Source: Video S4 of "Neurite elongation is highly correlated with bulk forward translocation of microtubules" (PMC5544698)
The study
The authors use fluorescent speckle microscopy with DIC or phase contrast to track microtubules and other neurite components in cultured chick sensory neurons and Aplysia bag cell neurons, and compare their motion with that of the growth cone.

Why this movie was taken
It is the Aplysia example, for comparison with a chick neuron. An untreated bag cell neuron, cultured on poly-L-lysine applied in hemolymph, was microinjected with rhodamine tubulin, which labels microtubules as speckles. Top left: DIC (whole neurite and growth cone). Top right, "MT": fluorescent tubulin, white on black; the paper's tubulin images were filtered to enhance speckles. Below each is its kymograph (distance horizontal, time apparently running downward), a still summary of the whole recording that looks the same in the first and last frames. 120 frames, 30 s apart, clock (m:s) from 00:00 to 59:30. Scale bar 10 µm.

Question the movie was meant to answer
How, if at all, do microtubules along the neurite and in the growth cone move over time, and how does this compare with any movement of the growth cone?

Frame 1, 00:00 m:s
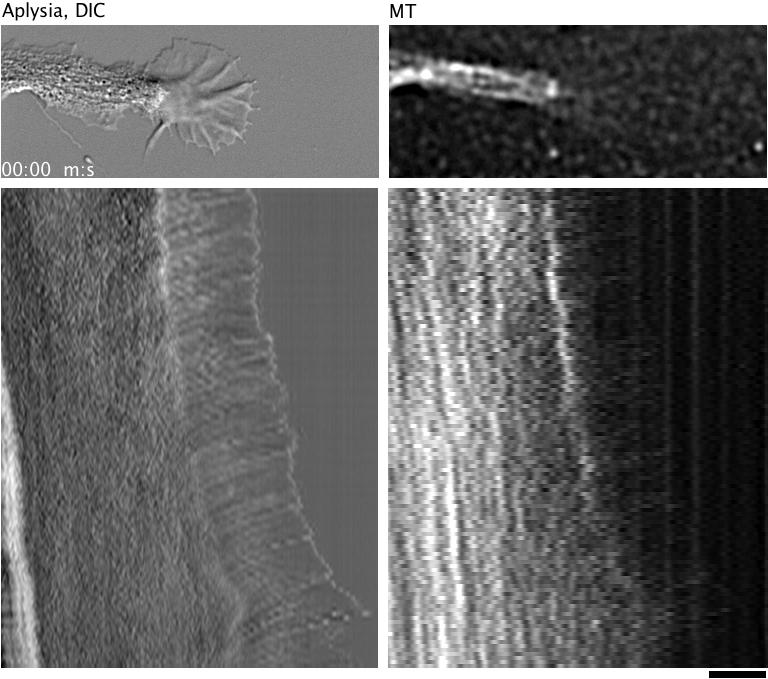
An Aplysia bag cell neuron is extending a neurite tipped by a broad growth cone. Microtubules and organelles fill the neurite shaft and the growth cone's central domain. Ahead lies the flat peripheral domain, where, in other work on these cells, actin assembles at the leading edge and flows rearward under myosin II, sweeping back most microtubules that enter. Advance requires that flow to be coupled to adhesion, while the microtubule-rich central domain follows. Whether it follows by assembly at microtubule ends, by motor transport of individual microtubules, or by forward movement of the whole array is the issue here. Incorporated rhodamine tubulin gives speckles that serve as fiduciary marks: new assembly alone would leave existing speckles in place, whereas bulk movement would carry many forward together.

At the start, the growth cone is spread and polarized. Its fan, about 18 µm long, is thin, organelle-poor and crossed by radial ribs, probably filopodial actin bundles. The granular shaft ends at its base, and the tubulin signal stops at about the same place in a bright spot, so few microtubules are detectable in the periphery. The kymograph, which already summarizes the hour, has many speckle tracks tilting gently toward the growth cone, but a single frame cannot show motion.

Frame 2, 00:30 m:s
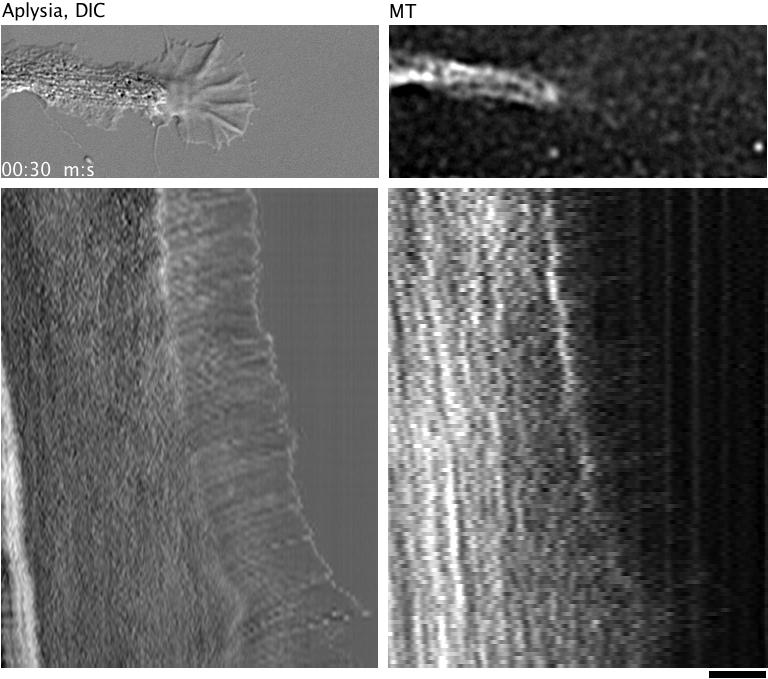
The growth cone remodels its peripheral actin over these 30 s without advancing. The fan's ribs are rearranged and some stand out as thicker folds, while its outline changes shape and the front stays within about 1 µm of where it was. The process at the base of the fan also swings to a new angle and looks thinner. Such fast turnover with little net gain fits protrusion balanced by retrograde flow. Two frames cannot show that flow, but the DIC kymograph does: its first 15 min have peripheral streaks running steeply rearward at roughly 4–5 µm/min, or about 2 µm per frame, while the shaft shows no such motion. Actin is unlabelled, so calling this actin flow rests on other work.

The microtubule array is steadier. The tubulin signal still ends at the base of the fan, and its bright tip changes shape without a clear forward step. That does not show that the array is stationary: the early part of the bright distal kymograph track slopes at roughly 0.1 µm/min, so only about 0.05 µm of movement is expected per frame, too little to see here. Periphery and microtubules thus differ in timescale and in direction, and bulk movement must be judged over many minutes.

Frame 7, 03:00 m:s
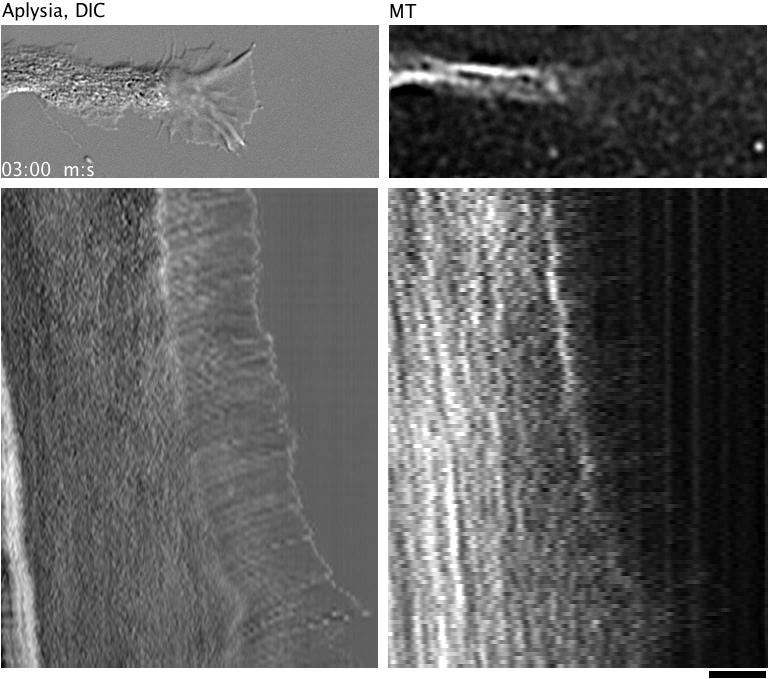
The growth cone is reorganizing its actin-rich periphery from side to side rather than moving forward. Over 2.5 min the rounded, evenly ribbed fan becomes more triangular. A thick fold develops first along one flank and later a second on the other, leaving a smoother, thin veil between them. The front stays within about 1 µm of its earlier position. Probably filopodial actin bundles drift sideways and merge, or the lamella ruffles and partly lifts there, while retrograde flow continues. The thin process at the base disappears, most likely by retracting, and short filopodia now project from the opposite side.

The microtubules rearrange within their bundle: the distal part, which had bent to one side, straightens, and one strand becomes brighter, perhaps as microtubules align or come into focus. Their main signal still ends near the fan's base, with only faint, uncertain signal ahead. At the kymograph's early rate of about 0.1 µm/min, only about 0.25 µm of advance is expected, which this lateral shifting and the changing tip shape could hide.

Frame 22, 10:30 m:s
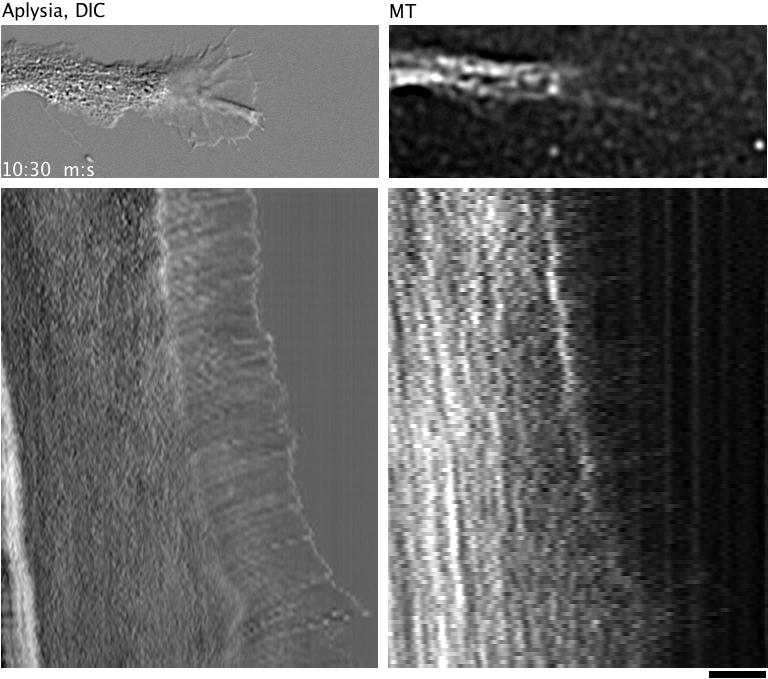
The growth cone keeps remodelling its periphery, while a few microtubules apparently probe ahead of a nearly stationary main array. Folds form on either flank and dissolve, leaving one thick central fold, but the leading edge gains under about 1 µm in 7.5 min.

A faint tubulin strand now runs roughly 10 µm or more beyond the bright bundle end, along this fold. Fainter strands had pointed toward the opposite flank and its fold at 03:30, 04:30 and 06:00–07:30, each fading within about a minute or two, so these are brief excursions. The present strand was not evident at 09:00 but is visible by 10:00. Such quick appearance fits plus-end assembly along bundled actin, though sliding, or extra soluble tubulin in the thick fold, is possible.

The bright end of the main array stays at the fan's base, as expected: its early kymograph track slopes at only about 0.1 µm/min, so under 1 µm of advance is due here. Probing microtubules therefore do not yet mean that the array is moving forward.

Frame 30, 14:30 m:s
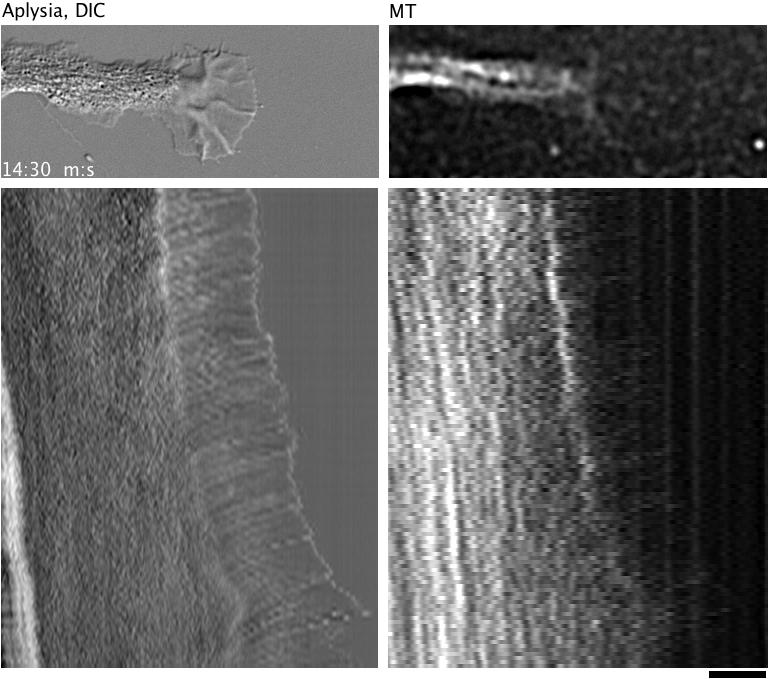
The few microtubules probing the periphery appear to be redirected sideways as the actin-rich periphery reorganizes. The thick central fold gives way to folds nearer one flank, and over the same minutes the faint tubulin strand, which pointed almost straight ahead, comes to bend steeply toward that flank. A second, thin strand points toward the opposite flank at 12:30–13:00, where a fold has also formed; by 14:30 only a short, faint wisp remains there. In other work on these cells, microtubules are coupled to filopodial actin bundles and are carried laterally and rearward with them. That would fit here, but shrinkage of one microtubule and growth of another along a new fold would look similar, and soluble tubulin in thick folds remains possible.

The leading edge makes no net gain, and may have lost about 1 µm. Meanwhile the granular central domain and the end of the main bundle seem to reach about 1–2 µm farther forward. The bundle tip changes shape too much to prove this alone, but the kymograph's distal track also drifts forward, by roughly 1 µm. Array advance therefore need not match leading-edge advance minute by minute.

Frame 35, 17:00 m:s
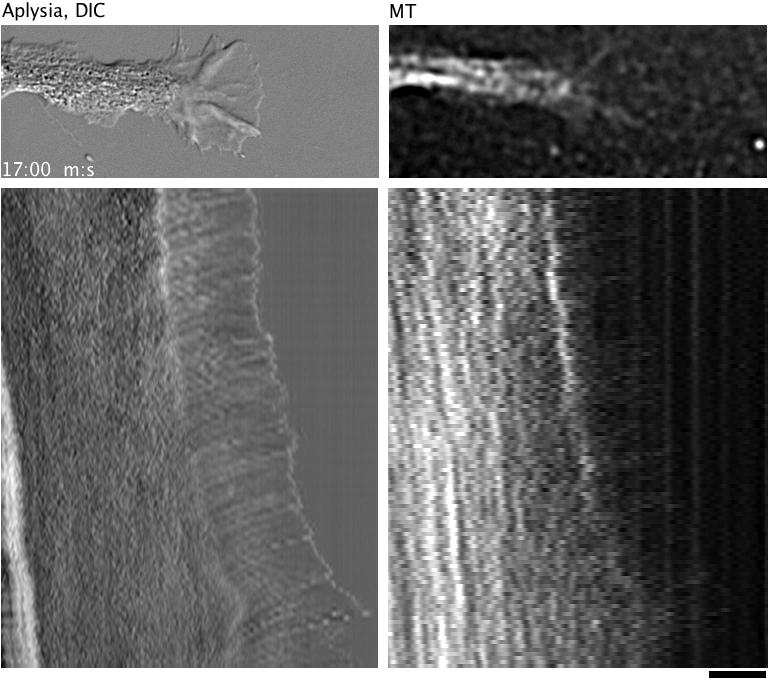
The growth cone gathers its periphery into two folded flanks, and the probing microtubules change folds with it. At 15:30 the faint tubulin strand still bends steeply sideways, toward a steep fold at the fan's edge; a separate, shallower fold already lies nearer the growth axis. By 16:00 a strand lies along that shallower fold instead, although the steep fold is still there and fades only by about 17:00. A new fold builds on the opposite flank from about 16:00. By 17:00 a thin, straight strand roughly 9 µm long runs along it.

The first change is therefore better read as one microtubule excursion replacing another on a neighbouring fold within 30 s than as a strand carried sideways by its own fold. The opposite strand becomes clear only after its fold, suggesting growth or capture along actin already in place. Its abrupt appearance would need unusually fast assembly, so it may partly have slid or come into focus. It is much narrower than its fold, which argues against soluble tubulin there.

The leading edge gains roughly 1 µm, but the main bundle end shows no clear advance, as expected for its slow kymograph drift.

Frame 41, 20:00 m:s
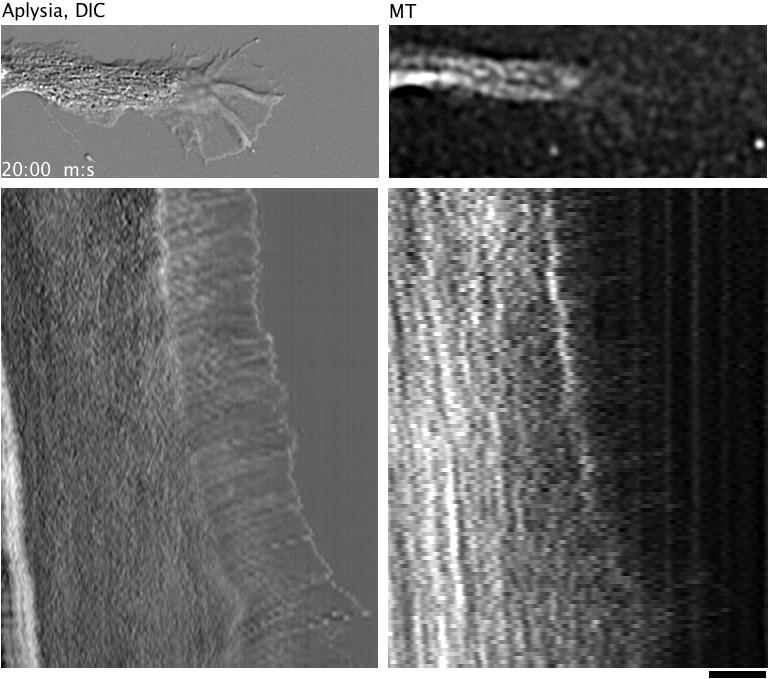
The growth cone now gains ground at its front, and the advance is led by one actin-rich fold. From 17:00 to 18:30 the thick fold on one flank swings toward the growth axis while its tip pushes forward. By 20:00 the front along the axis is about 3–4 µm farther out, and the kymograph shows a smaller step of about 2 µm. Probably protrusion there briefly outpaces retrograde flow, perhaps because adhesion strengthens. Meanwhile the veil on the opposite flank draws back, leaving a filopodium-like spike, so area is redistributed as well as added.

The probing microtubules follow the folds. One faint strand swings toward the axis with the leading fold from 17:00 and still lies along it at 19:00–19:30, the clearest case so far of a strand and its fold turning together and support for mechanical coupling. The strand on the withdrawing flank is lost, and a second wisp appears beside a smaller fold at 18:30–19:30. By 20:00 the wisps are too faint to follow individually.

The bundle end appears 1–2 µm farther forward, but its shape fluctuates nearly that much. Its kymograph track drifts only about 0.5 µm, so the front advances in bursts while the main array creeps.

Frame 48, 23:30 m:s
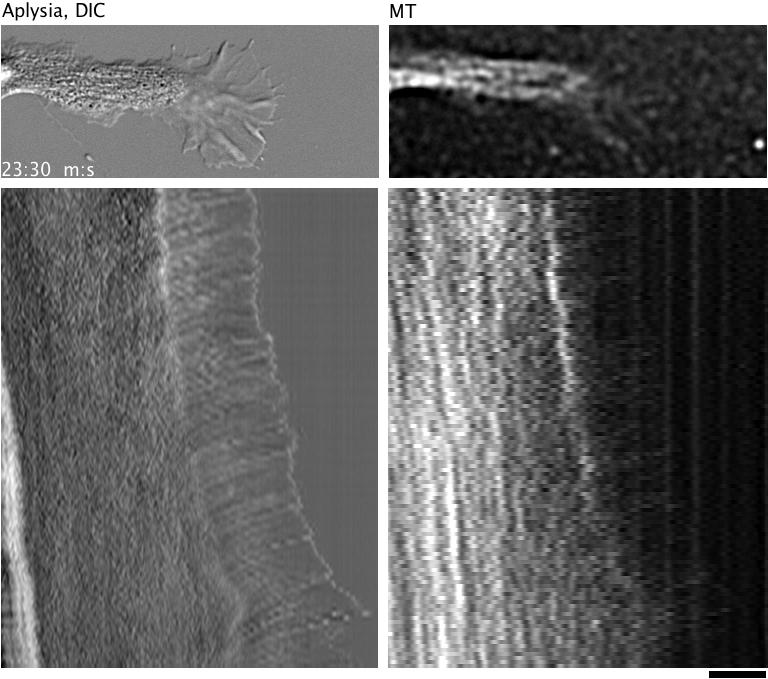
The growth cone has stopped gaining ground and rebuilds its width instead. The front along the axis stays within about 1 µm, while the flank that had withdrawn to a spike spreads again, most clearly after 22:30, into a veil edged with short filopodia. Probably actin assembly resumes between the filopodia there, while protrusion and retrograde flow nearly balance at the tip. The earlier gain is thus held, which suggests that adhesion resists retraction, though adhesion is not visible here.

Microtubules probe the opposite, folded flank. Wisps point that way from 21:00 but vary between frames, and a brief one nearer the axis at 22:00 does not last. By 23:30 two nearly parallel strands, the longer about 10 µm, lie among diagonal folds, fitting repeated growth or sliding along actin bundles.

The main bundle end shows no clear step, but its kymograph track drifts forward by about 0.5 µm. The array therefore keeps creeping while the front pauses.

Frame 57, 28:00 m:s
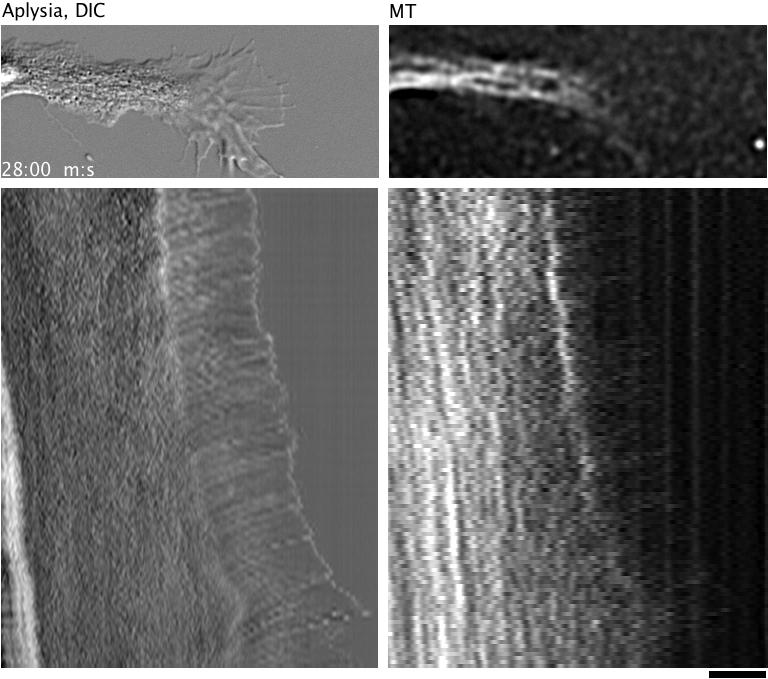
The microtubule bundle now bends toward the flank its microtubules have been probing, so reorientation involves the main array as well as single strands. The bundle end runs nearly straight until about 25:00, turns toward that flank by 26:00, and by 28:00 curves smoothly into a strand about 10 µm long. Strands there vary in number, with one clear at 24:00, little at 25:00 and two nearly parallel at 27:00, so individual microtubules cannot be followed throughout. Another faint strand runs nearly straight ahead at 24:30–25:30, beside an axial fold, so the probing is not confined to the flank. Repeated entry along actin folds, followed by pulling or bending of the bundle, is likely, though a shifting growth cone could deflect it too.

The periphery also turns. A curled fold forms at the base of that flank from about 24:00–24:30, probably from ruffling or local contraction. Several steep folds replace it by 28:00, when the flank extends beyond the imaged area. The axial front gains only 1–2 µm, and the bundle's kymograph track about 0.5–1 µm; sideways bending means the track may not capture the full movement.

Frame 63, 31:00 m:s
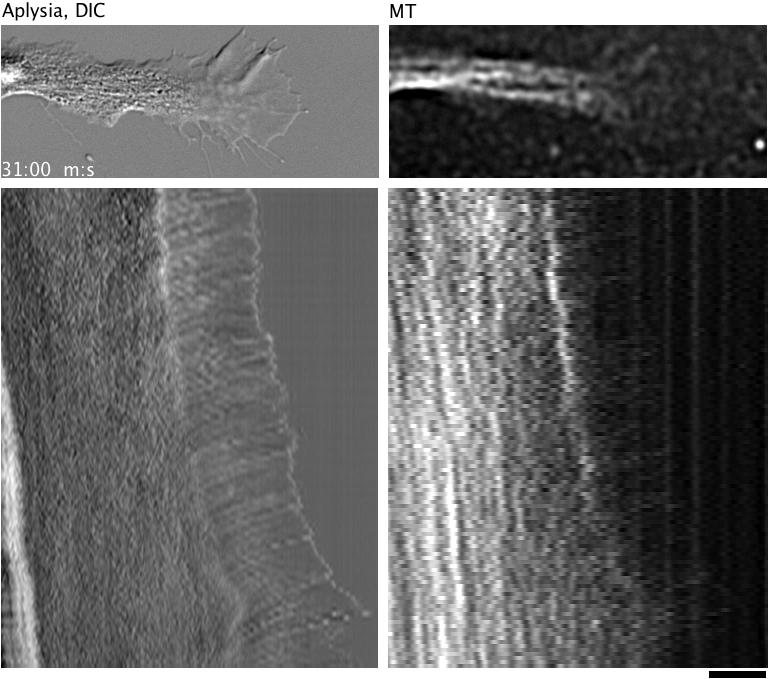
The growth cone shifts its folded actin from one flank to the other, and the microtubule excursions switch sides with it. By 28:30 the steep folds on the favoured flank have merged into one thick fold, with a sharp tubulin strand roughly 11 µm long along it. The strand persists at 29:00 but has mostly faded by 29:30, as that flank withdraws, leaving short filopodia. Rapid depolymerization is plausible, but loss within 30 s could also reflect buckling or leaving focus. A new strand already leaves the bundle toward the other side at 29:00, while the first is still present, and faint strands remain there through 31:00 as folds appear near the axis and collect on that flank. Because the two overlap in time, one microtubule population replaces another rather than a single strand swinging across. This again fits guidance by actin.

The main bundle's end largely straightens, so the bend at 28:00 was a reversible deflection rather than lasting reorientation. The front gains about 2–3 µm as a smooth veil spreads along the axis. The kymograph's microtubule track advances under 1 µm, and the changing bundle tip shows no clear step.

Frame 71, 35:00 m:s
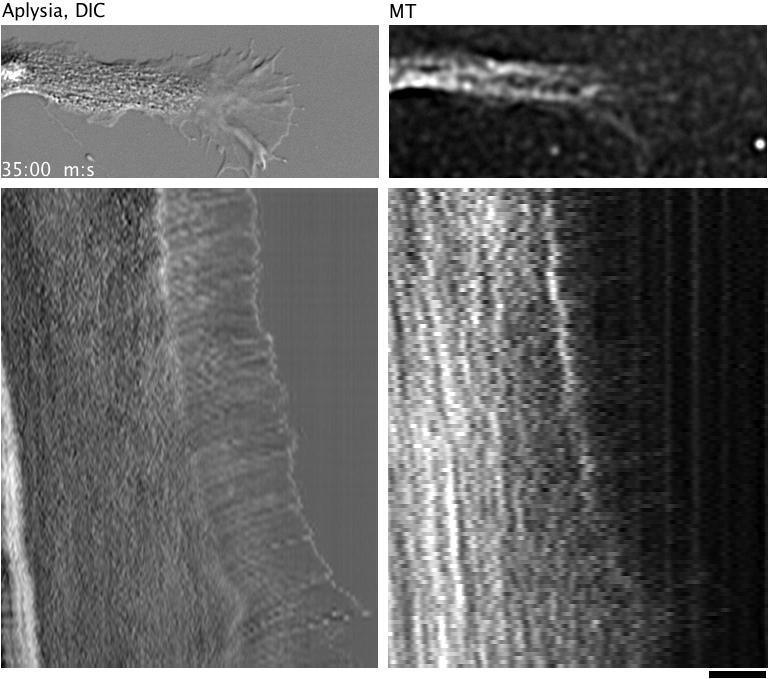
The growth cone moves its folded actin back to the flank it abandoned near 29:30, and microtubule excursions return with it. Until 32:30 the first flank holds a sharp fold, which thins to a spike at 33:00 and gives way to short filopodia. Meanwhile a veil spreads on the opposite flank, and by 34:30 a thick fold crosses it. Protrusive actin probably weakens on one side as it builds on the other.

The wisp on the first flank fades by about 33:00. At 34:00 a strand roughly 10 µm long runs almost straight ahead while only faint signal reaches the other flank; by 34:30 a curved strand of similar length runs along the new fold, and at 35:00 it looks frayed, perhaps two microtubules. The axial strand is still faintly present at 34:30, so the switch passes through several coexisting excursions. Fast plus-end growth, sliding or capture by the fold could each explain the new strand.

The main bundle keeps its heading, so only its distal microtubules follow the switch. The axial front gains nothing clear, while the kymograph's microtubule track drifts forward by at most about 1 µm.

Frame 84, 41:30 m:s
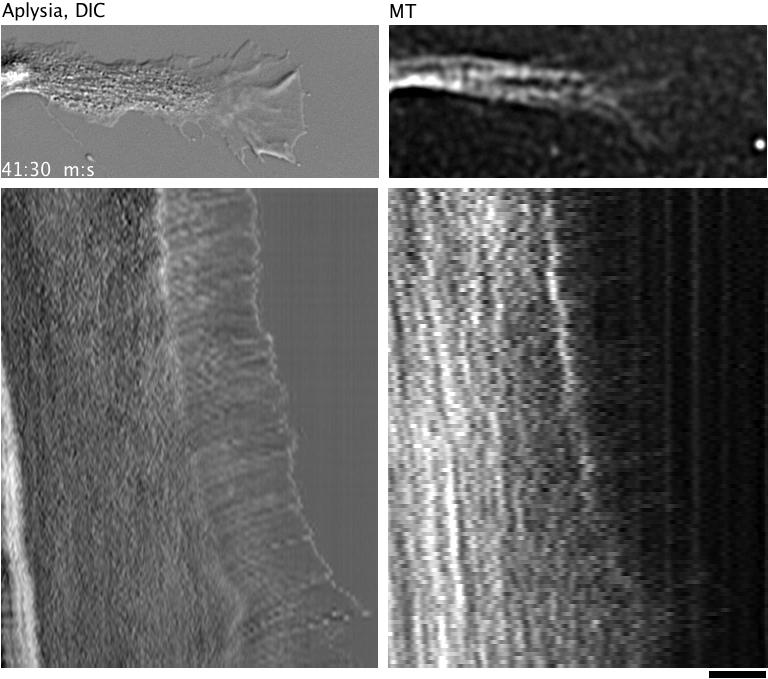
The growth cone's microtubule array is splaying at its end, sending microtubules into the periphery for longer than in most earlier excursions. The flank fold swings toward the growth axis between 36:00 and 38:00, and the faint tubulin strand beside it becomes less steep, again fitting mechanical coupling to actin. Microtubules remain detectable on that flank, although the strand is faint at 39:30, and by 40:30 several wisps diverge, one nearly along the axis. At 41:30 folds stand on both flanks: a curved, frayed strand roughly 10 µm long runs out of the bundle toward one, with a fainter wisp toward the other.

The compact bright bundle tip is less distinct, and its kymograph track dims from about 38:00. Microtubules probably spread from the tip by growth, sliding or unbundling, though bending off the measured line or focus would also dim it. The front gains 1–2 µm, mostly by 38:00, and holds it; the blurred track suggests an array advance nearer 1 µm.

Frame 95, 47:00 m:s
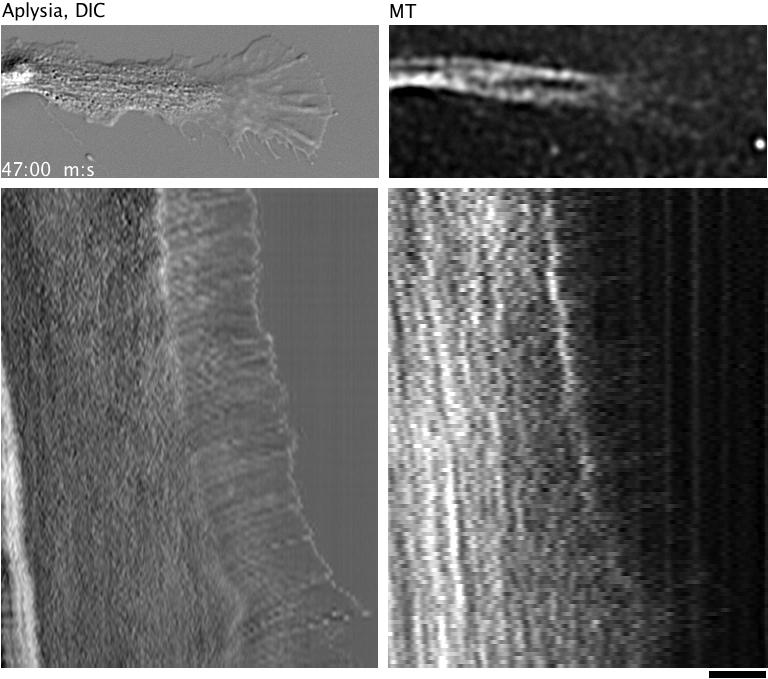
The growth cone begins its fastest sustained advance so far, with the periphery outrunning the microtubule array. From 41:30 to 47:00 the front along the axis gains about 4–5 µm, near 0.8 µm/min, fairly steadily and without a single leading fold. Ribs fan out around the axis, while the flank where the curved strand lay draws back to short filopodia by 47:00. The kymograph shows peripheral features still flowing rearward at roughly 4–5 µm/min, with no clear slowing. That favours faster actin assembly at the edge over a strong slowing of flow by adhesion, though a modest slowing would be missed.

The organelle-rich central domain follows by only about 1–2 µm, so the periphery lengthens. Shaft speckle tracks in the kymograph drift forward together at roughly 0.1 µm/min, which supports slow bulk movement in addition to any assembly.

The curved microtubule strand is lost by 42:30, but a straighter one about 10 µm long reaches the same flank at 44:00–44:30, with another nearly along the axis. The bundle end closes into a hook at 46:00, perhaps from microtubules buckling under retrograde flow, then frays by 47:00, when a faint strand reaches roughly 15 µm ahead at a shallower angle. Microtubules thus keep exploring the enlarged periphery, with no sign yet of consolidation.

